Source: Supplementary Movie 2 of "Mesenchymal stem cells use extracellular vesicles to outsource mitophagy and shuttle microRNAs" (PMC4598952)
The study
The authors culture human bone-marrow mesenchymal stem cells (MSCs) and use live imaging and other assays to study how these cells handle their mitochondria, and how they interact with macrophages.

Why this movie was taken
It tests the effect of chloroquine, a drug that prevents lysosomal degradation and so blocks mitophagy flux. Human MSCs in normal serum carry two baculovirus-delivered labels: GFP targeted to mitochondria (green) and RFP fused to LC3, marking phagosomes (red/orange); overlap looks yellow. Grey is the transmitted-light (DIC) image. Single panel, 12 frames, about 5 min apart; the printed clock runs from 0:01:00.945 to 0:56:14.497. Scale bar 10 µm. The last frame is labelled '5uM Chloroquine (704.03 s)'; the first has no drug label. The 704.03 s is probably the time of addition, but this is not stated. The caption gives 3-5 µM, the methods 3 µM.

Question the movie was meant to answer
Do the shape of the cell and the appearance of its green and red labels change when chloroquine is present, and if so how and when?

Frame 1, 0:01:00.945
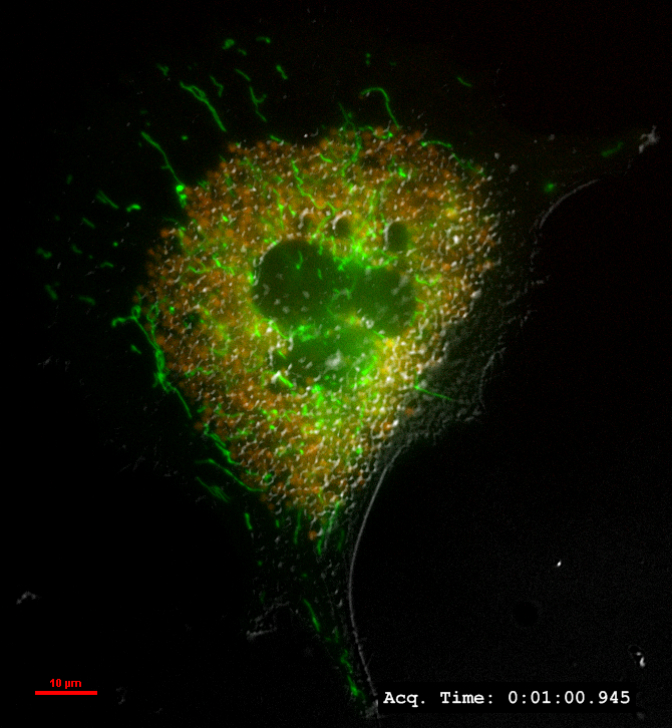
This is a single human mesenchymal stem cell, with mitochondria marked by targeted GFP and autophagic compartments by RFP-LC3. LC3 is lipidated onto autophagosome membranes, which can enclose worn mitochondria and then fuse with acidic lysosomes for digestion. RFP tolerates acid, so RFP-LC3 probably reports both autophagosomes and autolysosomes. Chloroquine, a weak base, is known to become trapped in lysosomes, raising their pH, often swelling them and impairing fusion and digestion; made but uncleared compartments should therefore accumulate.

If 704 s marks drug addition, this frame at about one minute is the untreated baseline. The cell is adherent and polarised, with a thin, spread margin and a long tapering process. Its mitochondria include separate threads and short rods reaching into that margin, so the network is not wholly fragmented. The thick cell centre is already crowded with round RFP-LC3 bodies, roughly a micrometre across, suggesting high autophagic load, slow clearance or reporter overexpression. The large label-poor lobes are probably a lobed nucleus or several nuclei, while the smaller round clearings nearby look like vacuoles, present before any presumed drug effect. GFP and RFP-LC3 overlap most beside the nuclear region, but stacked organelles in this thick area could produce that without mitophagy.

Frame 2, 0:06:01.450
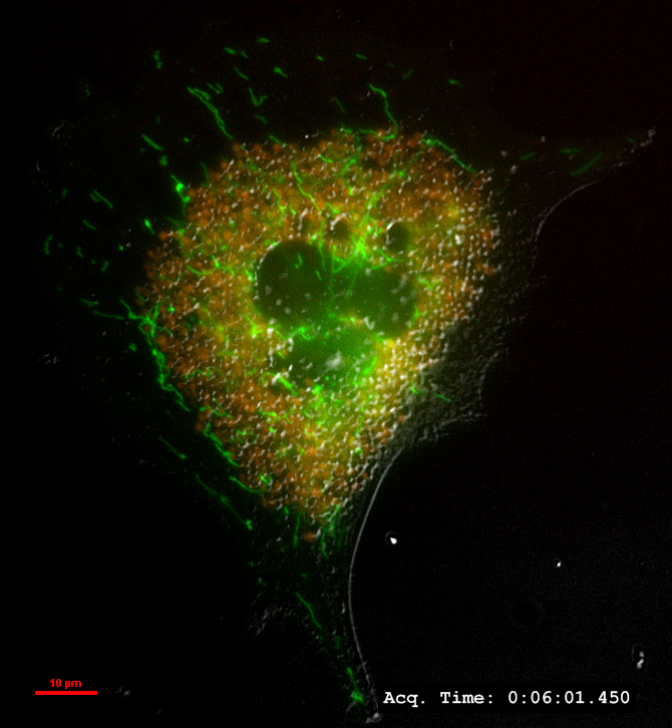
At about 361 s, still before the presumed drug addition at 704 s, the cell is rearranging its mitochondria while its shape and RFP-LC3 compartments hold steady. In the thin margin, rods and threads have changed position, and the narrow arm on the far side now holds several rods where there were only one or two. Along the flank of the LC3-rich centre, some long threads now appear as shorter, separate pieces. Mitochondria are known to travel on microtubules by kinesin and dynein, and to divide and fuse, so both transport and fission probably contribute; five-minute gaps, and threads slipping out of focus, prevent following individual organelles.

The RFP-LC3 bodies remain packed in the same territory with no clear change in size or overlap with mitochondria, and the nuclear lobes, larger vacuoles and tapering process persist. This gives a baseline: mitochondrial movement and some shortening cannot by themselves be credited to chloroquine later.

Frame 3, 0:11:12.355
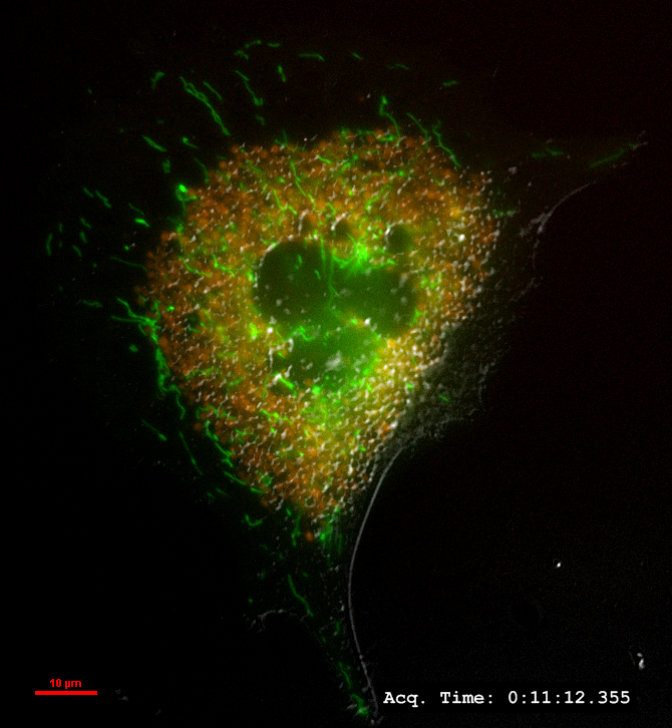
At about 672 s, some 30 s before the presumed drug addition, the cell is still rearranging its mitochondria without any visible change in its autophagic compartments. In the thin margin, rods and threads take up new positions, and the mitochondria in the narrow arm now include a longer thread lying nearer its tip. Threads several micrometres long persist in the margin, while some along the lower flank look shorter. The earlier shortening has therefore not become network-wide fragmentation; transport with local fission and fusion is the likeliest basis, though focus could contribute.

RFP-LC3 bodies keep their crowded territory, number, approximate size and overlap with mitochondrial GFP, and the nuclear lobes and larger vacuoles persist. The cell edge changes only locally. A bright fold has risen where the narrow arm meets the cell body, probably a membrane ruffle, and the short side spur beside the tapering process has drawn back a little, leaving a smooth concave edge. If 704 s does mark addition, this is the last pre-drug reference: small edge movements already belong to the baseline, and only sustained vacuole growth, RFP-LC3 accumulation or retraction of the whole margin would exceed it.

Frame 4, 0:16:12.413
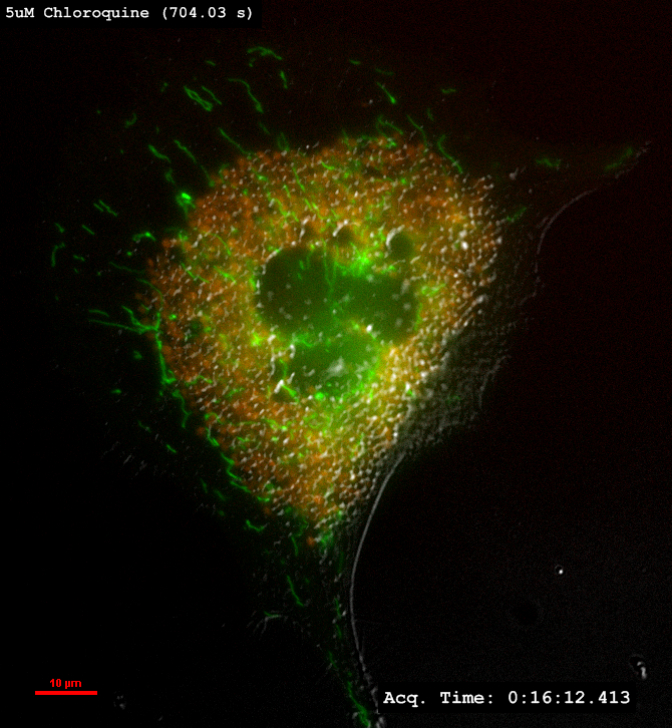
About 4.5 minutes after the presumed addition, the cell shows no clear chloroquine response. The drug label first appears in this frame, and the cell and fixed dust have jumped together by a little over 1 µm, as if the dish had been handled; both strengthen the reading of 704 s as the addition time. Chloroquine accumulates in lysosomes and raises their pH, but a visible backlog needs undigested autophagosomes to collect, or LC3 to be attached directly to the lysosomal membrane, which chloroquine can also induce [PMC11361636]. Red tags such as mRFP (pKa 4.5) hold their fluorescence in acid much better than EGFP (pKa 5.9) [PMC4207750], so RFP-LC3 would report little of the pH rise itself. Mitochondrial GFP already inside lysosomes could brighten as pH rises, yet its overlap with RFP-LC3 shows no clear gain.

The RFP-LC3 bodies remain crowded around the nuclear lobes, slightly less crisp, probably from a small focus shift. The larger vacuoles have not measurably grown, and the tapering process and narrow arm remain extended. Mitochondria keep rearranging: longer threads now reach outward from one side of the LC3-rich centre, while fewer are distinct along the lower flank. This resembles baseline motility, without network-wide fragmentation.

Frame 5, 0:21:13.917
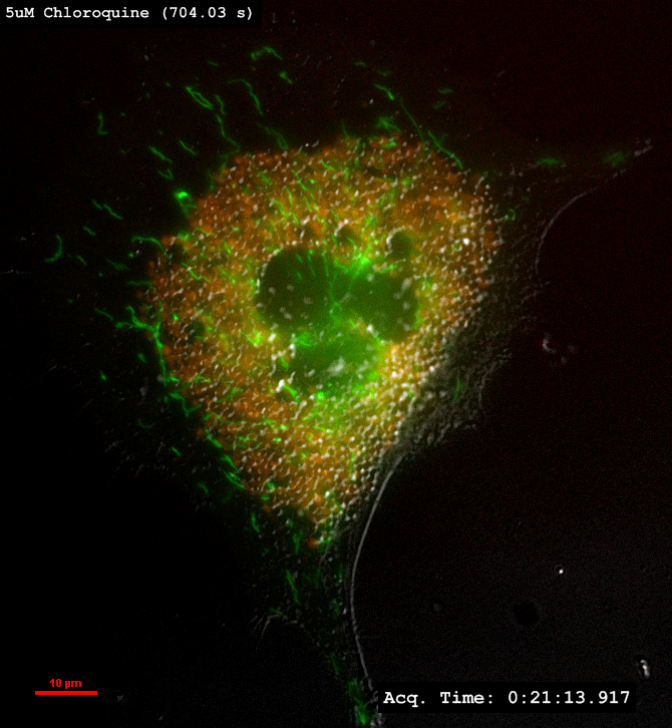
About 9.5 minutes after the presumed addition, the cell still shows no response that can be pinned on chloroquine. Its mitochondria keep moving and remodelling in both directions. The longer threads that had reached outward from one side of the LC3-rich centre are now shorter and closer to it, the chain along the lower flank is more broken up, and the outermost mitochondrion of the narrow arm has gone from a rod to a blurred clump, perhaps by curling up or leaving focus. On the opposite upper side, threads several micrometres long remain, and fine threads in the cleft between the nuclear lobes stand out more clearly, perhaps partly through focus. Mixed local transport, fission and fusion fit this better than drug-driven fragmentation.

RFP-LC3 bodies keep their size, crowding, total signal and overlap with mitochondrial GFP, and the larger vacuoles have not swollen. Lysosomal pH may already be rising, but backlog on an already crowded population would be hard to see this early. The side spur beside the tapering process stays short and trails several thin fibres, as where an edge has drawn back from its adhesions; this spur was already shortening before the drug, so it is probably local edge remodelling. The process and narrow arm remain extended.

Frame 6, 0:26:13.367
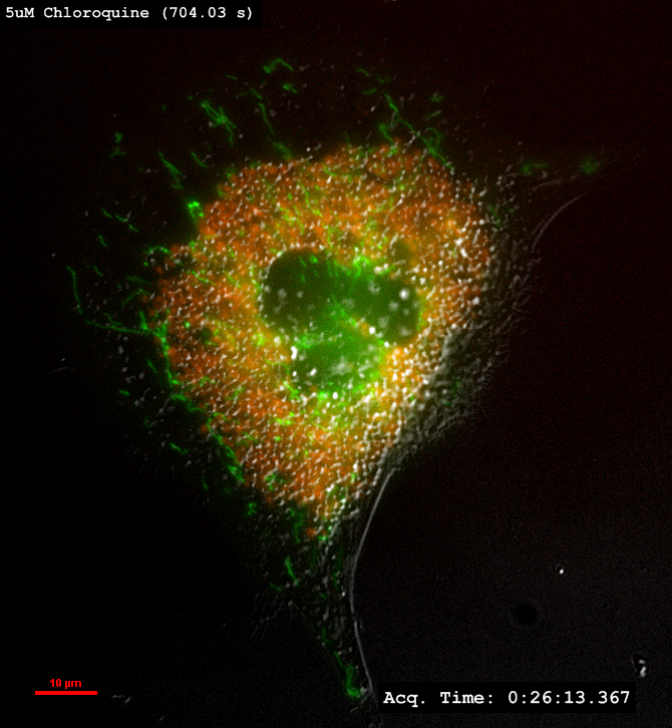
The cell is starting to pull its margin inward, the first shape change to exceed the pre-drug baseline, about 14.5 minutes after presumed addition. Peripheral mitochondria along the upper and left margins have shifted roughly 1-2.5 µm toward the centre, against about 0.5 µm or less per interval before. Those in the narrow arm and tapering process have moved back about 3 µm, and the arm's tip is fainter. Because these shifts converge while the nuclear lobes hardly move, stage drift cannot explain them. Actomyosin contraction with weakening adhesion probably draws the cytoplasm in. Chloroquine fits the timing, but spontaneous retraction or light stress remains possible.

The cell's interior changes in the same interval. RFP-LC3 signal summed over the cell, flat until now, rises by about a fifth while mitochondrial GFP does not. The bodies are no larger or more numerous, and the rise also covers the nuclear lobes, so it is not a clear backlog; thickening, focus or lamp output could contribute, although thickening alone should brighten both labels. Refractile granules seen in transmitted light become more numerous and conspicuous, some rounded beads about 1 µm across lying over and beside the nuclear lobes, probably vesicles, possibly swollen lysosomes. The large round vacuoles above the lobes have faded rather than swollen. Long mitochondrial threads persist at the left margin, so retraction has begun without general fragmentation.

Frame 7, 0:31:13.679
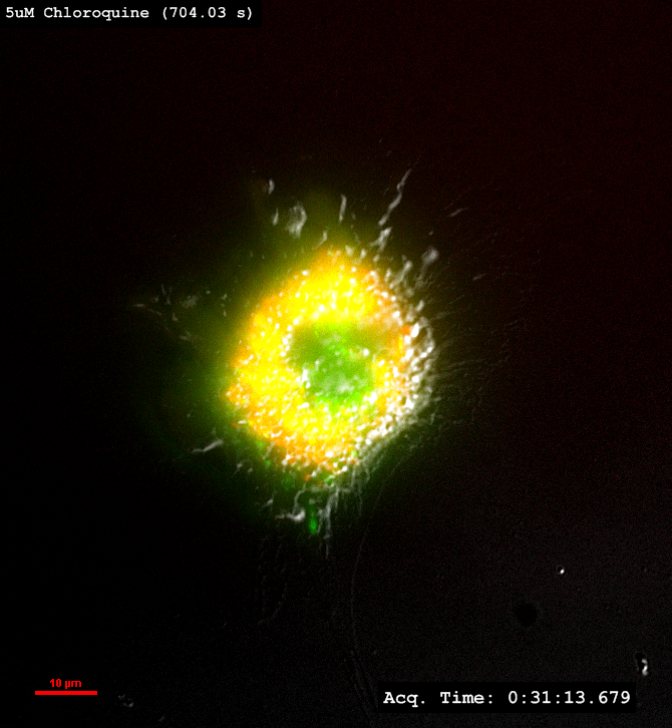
The cell has rounded up and lost most of its spread form within five minutes, turning the slow retraction seen earlier into collapse about 19.5 minutes after presumed addition. The LC3-rich territory has shrunk from roughly 60 by 48 µm to about 35 by 31 µm, and the narrow arm and tapering process have withdrawn; a short GFP-bright piece lags in the base of the process, probably a mitochondrion caught in the trailing cytoplasm. Radiating fibres and membrane remnants mark the old footprint, as expected when contractile actomyosin pulls the body in faster than all adhesions release. The nuclear region is also narrower, probably squeezed or reoriented as the cell thickens.

Mitochondrial GFP and RFP-LC3 now overlap almost throughout the cytoplasm and look much brighter, to the point that parts of the body are saturated, the RFP more widely. GFP summed over the whole field has not risen, so the brightening can come from piling the same label into a smaller, thicker cell, without new mitophagy or recovery of acid-quenched GFP; clipping could hide a modest gain. Single mitochondria and LC3 bodies can hardly be resolved, so fragmentation or backlog cannot be judged. Chloroquine toxicity is plausible, but light stress remains possible; rounding alone does not establish death.

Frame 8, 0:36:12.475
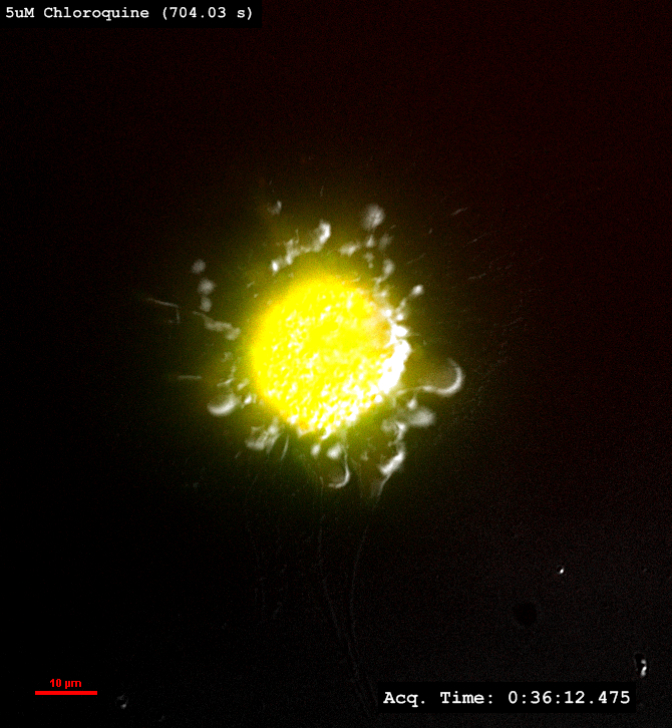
The cell is still contracting, and its surface now appears to be blebbing, about 24.5 minutes after presumed addition. The body has tightened from about 33 to 25-26 µm across into a near-sphere, and rounded protrusions, the largest about 5 µm, ring it. Most show little label; the larger ones on the right and at the base already hold a faint RFP-LC3 haze with some GFP. In other cells, blebs form when pressure from the contractile actomyosin cortex drives membrane outward [PMC3989058], and cytosol probably fills them before organelles can enter. The smaller, beaded ones may instead be retraction fibres breaking up. Faint fibres still trace the old footprint.

Mitochondrial GFP and RFP-LC3 now overlap across the whole body, covering the nuclear clearing. Organelles stacked above and below the nucleus, with both signals clipped at full brightness over nearly all of the body, explain this without new mitophagy or nuclear loss. LC3 backlog cannot be judged.

Rounding with blebbing suggests severe stress, possibly early apoptosis, but retained labels argue against gross lysis and no death marker is present. Chloroquine and light damage both remain possible causes.

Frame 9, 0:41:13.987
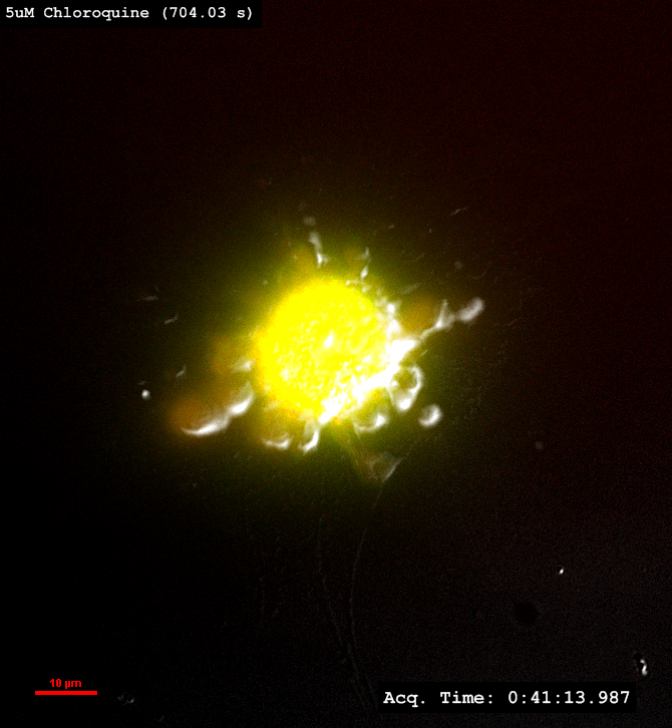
The cell is still blebbing about 29.5 minutes after presumed addition and has pushed out its largest protrusion so far, while its body tightens only slightly, by about 1 µm to roughly 24 µm across. A broad process on the lower left now reaches some 15 µm beyond the body and is filled with diffuse RFP-LC3; a smaller filled lobe with a beaded stalk stands on the right, and a wedge at the base ends on an old retraction fibre. Several small beads on the upper left are gone and rounded blebs crowd the lower sides. This suggests that actomyosin and membrane remain active, although five-minute gaps hide individual bleb cycles. One small rounded body looks separate, but its connection may be out of focus.

These protrusions carry proportionately little mitochondrial GFP. Soluble, unlipidated RFP-LC3 probably flows in with cytosol while mitochondria stay behind, although LC3-labelled vesicles too blurred to resolve could also be there: in untreated cells of this study they do enter blebs at the cell edge. Confinement of the signal suggests that the membrane still holds proteins. This redistribution is not evidence of autophagosome backlog, which remains unreadable in the saturated body. Early apoptosis is more plausible, but neither death nor chloroquine as its cause is established.

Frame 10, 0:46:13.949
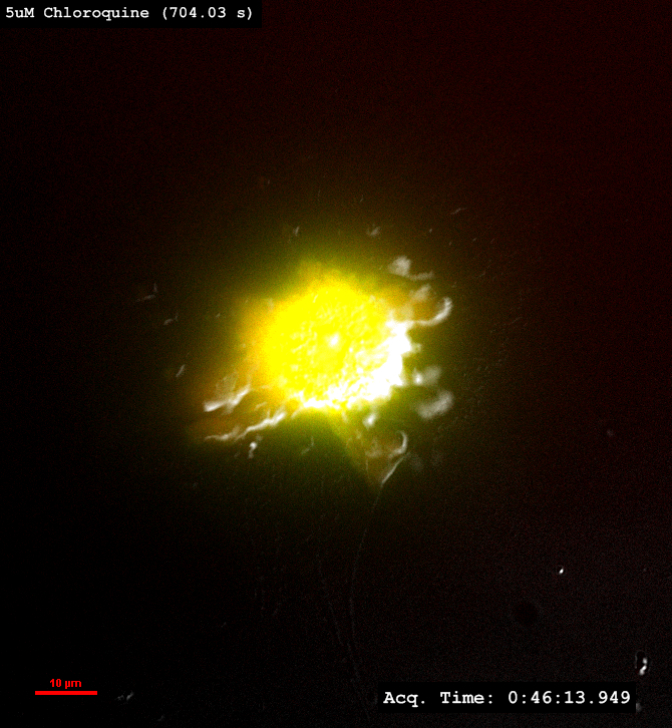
The cell has stopped tightening and is reshaping the protrusions it already had, about 34.5 minutes after presumed addition. Its body is still about 24 µm across but less round, roughly 26 by 22 µm. The broad lower-left process has drawn in by some 3-4 µm and now shows as two narrower tongues. RFP-LC3-rich cytoplasm has meanwhile filled in as a fringe along the left and upper sides, and the wedge at the base has broadened and brightened, its tip still tethered to the same retraction fibre. Most of the discrete blebs along the lower edge have gone. They probably retracted, merged or were replaced as cortical tension shifted. The cell is not respreading in any clear way, since its farthest reach has shortened.

The fringe again carries proportionately more RFP-LC3 than mitochondrial GFP, consistent with cytosolic reporter entering ahead of organelles. Blurred bodies at the right could be detached fragments or blebs out of focus. Continued remodelling and retained label argue against gross lysis, but apoptosis remains possible. Saturation in the body still hides any LC3 backlog, so chloroquine's effect on mitophagy cannot be read here.

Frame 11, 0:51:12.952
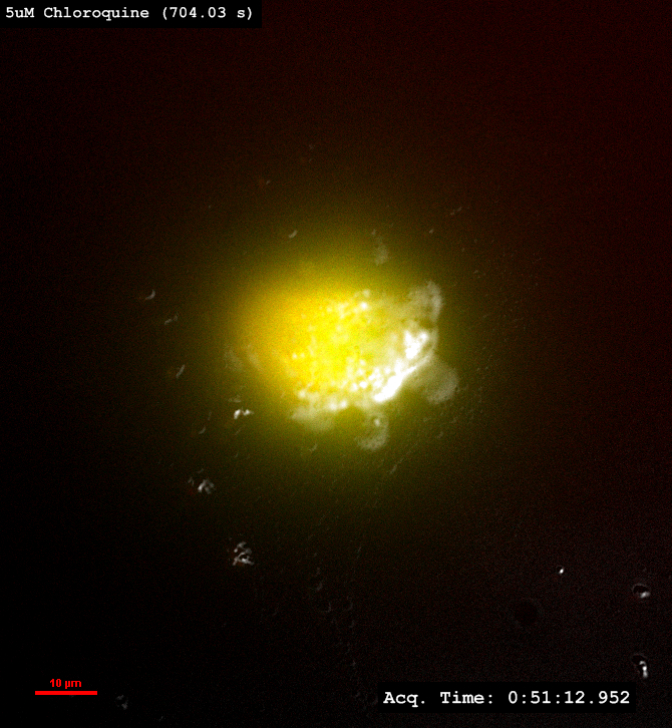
The cell has withdrawn or lost its broad protrusions and now seems to be losing its hold on the substrate, about 39.5 minutes after presumed addition. The lower-left tongues and basal wedge are gone, the fibre tethering that wedge is reduced to faint, beaded remnants, and the body has slipped sideways by about 1.5 µm. Small clumps now lie beyond the lower-left edge, perhaps torn membrane or shed fragments.

Pale rounded lobes, up to about 5-6 µm, bulge from the right and lower sides with little distinct RFP-LC3 signal, unlike the earlier filled blebs; the RFP-LC3-rich fringe survives only as a blurred cap on the left. Mitochondrial GFP and RFP-LC3 remain in the body but look dimmer and more diffuse. Their light summed over the field has not fallen, so the label has mostly blurred as the cell lifted out of focus; soluble reporter leaking away in bulk is not supported, although the pale lobes could be leaky and glare could hide weak signal in them. The body's coarse grains, seen in transmitted light, cannot be identified as LC3 bodies. Dying now looks likelier than recovery, but the cause and mitophagy flux remain unresolved.

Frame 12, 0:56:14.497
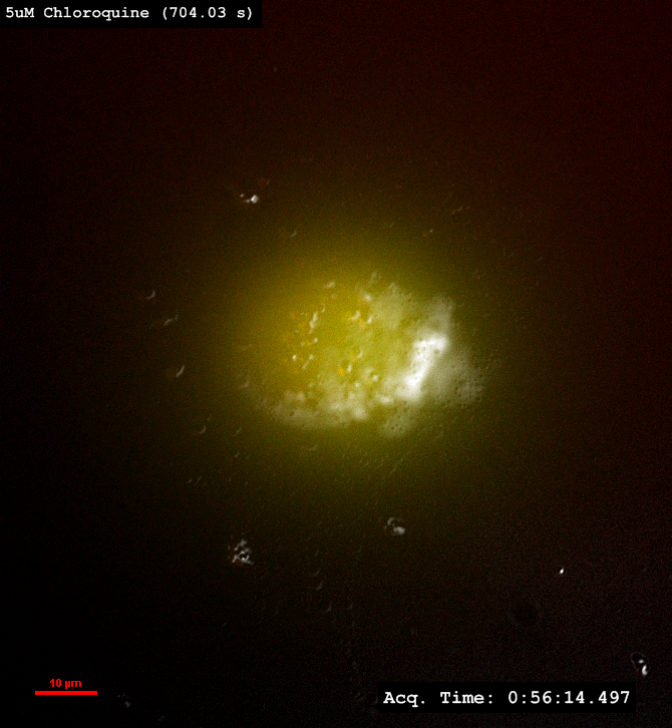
The cell is now losing organised structure, with no sign of recovery, about 44.5 minutes after presumed addition. Its separate pale lobes have merged into a ragged skirt along the lower and right sides, reaching about 4 µm farther right, and the body has slipped another 2 µm or so the same way. Mitochondrial GFP and RFP-LC3 have both spread into a diffuse haze, with only a few RFP-LC3-bearing specks distinct. Mitochondrial GFP summed over the field falls by only about 7%, and old adhesion remnants stay sharp, so the apparent fading is mainly a body lifted out of focus; leakage or bleaching can account for little of it. Dark pits in the skirt may be vacuoles or substrate remnants seen through it. Some nearby clumps have gone and others appeared, suggesting loose debris.

Detachment is well supported; late apoptosis or secondary necrosis is likely, though unproven without a death marker. Overall, retraction began about 14.5 minutes after presumed addition, in the same interval as a modest RFP-LC3 rise and before any readable gain in the size or number of LC3 bodies. The later label overlap mainly reflects rounding, so this single cell, without a matched vehicle control, cannot show blocked mitophagy or separate chloroquine toxicity from light damage.

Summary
This mesenchymal stem cell carries mitochondrial GFP and RFP-LC3, which marks autophagic compartments. Chloroquine is known to raise lysosomal pH and impair digestion, so LC3 compartments should gradually accumulate. From 1 to 11 min the cell stayed spread, its mitochondria moved and remodelled, and crowded RFP-LC3 bodies surrounded the nuclear lobes. Drug addition was probably at 11:44. At 16 and 21 min the cell kept its shape and LC3 pattern. At 26 min the margin and its mitochondria drew inward by 1-3 µm, RFP-LC3 rose by about a fifth without a rise in mitochondrial GFP, and refractile granules multiplied. By 31 min the cell had rounded up, leaving adhesion remnants, probably through actomyosin contraction and adhesion loss. From 36 to 46 min it tightened slightly, apparently blebbed and remodelled its protrusions, the largest filled with RFP-LC3. From 51 to 56 min it lost organised structure and slipped sideways, and both labels blurred with little loss of total mitochondrial GFP, consistent with detachment and probably death. Mitophagy flux was never directly readable.

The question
Partly. Shape and labels do change with chloroquine present, but the movie cannot show that chloroquine is the cause. The 16 and 21 min frames show no clear drug effect; retraction and the modest RFP-LC3 rise start at 26 min, about 14.5 min after presumed addition, and collapse is plain at 31 min. Separate mitochondrial threads and LC3 bodies then give way to bright, almost complete overlap, partly saturated from 31 min, almost wholly from 36 to 46 min, and hazy by 56 min. Rounding and stacked organelles can explain that overlap, and total mitochondrial GFP did not rise, so it is not evidence of blocked mitophagy. Another movie of the study (Supplementary Movie 3) shows part of a dual-labelled stem cell, with macrophages and no chloroquine mentioned, imaged at first every 5 min; it stays spread for about 15 h. Imaging at this pace therefore need not kill such cells, but exposure may differ. With one treated cell, no vehicle control and an inferred addition time, light damage or spontaneous death remains possible.

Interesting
1. The cell is packed with RFP-LC3 bodies and has vacuoles before the presumed addition (1 min). Stem cells filmed without chloroquine in the study (Supplementary Movies 1 and 3) also carry many, so the load is not peculiar to this cell. High autophagic activity, slow clearance or reporter overexpression could explain it. The crowding is certain, its cause is not. Compare endogenous LC3 and p62 with and without bafilomycin, at several reporter doses.

2. Retraction begins together with a rise of about a fifth in RFP-LC3 and more refractile granules, but without larger or more numerous LC3 bodies or general mitochondrial fragmentation (26 min). The rise could reflect LC3 or lysosomal changes; chloroquine can also attach LC3 directly to lysosomes [PMC11361636]. Focus or lamp output could contribute too. I am confident that the signal rose, not of why, and five-minute steps cannot say which change came first. Test with vehicle and unilluminated controls, faster imaging, a lysosomal dye, ROCK or myosin inhibitors, and autophagy-deficient cells.

3. Some protrusions hold diffuse RFP-LC3 but proportionately little mitochondrial GFP (41 min). Soluble LC3 probably enters blebs with cytosol while mitochondria stay behind, though unresolved LC3 vesicles are possible; moderate confidence, given glare. Image a lipidation-defective LC3 mutant alongside a free cytosolic protein, with annexin V and a membrane-impermeant dye to time death.

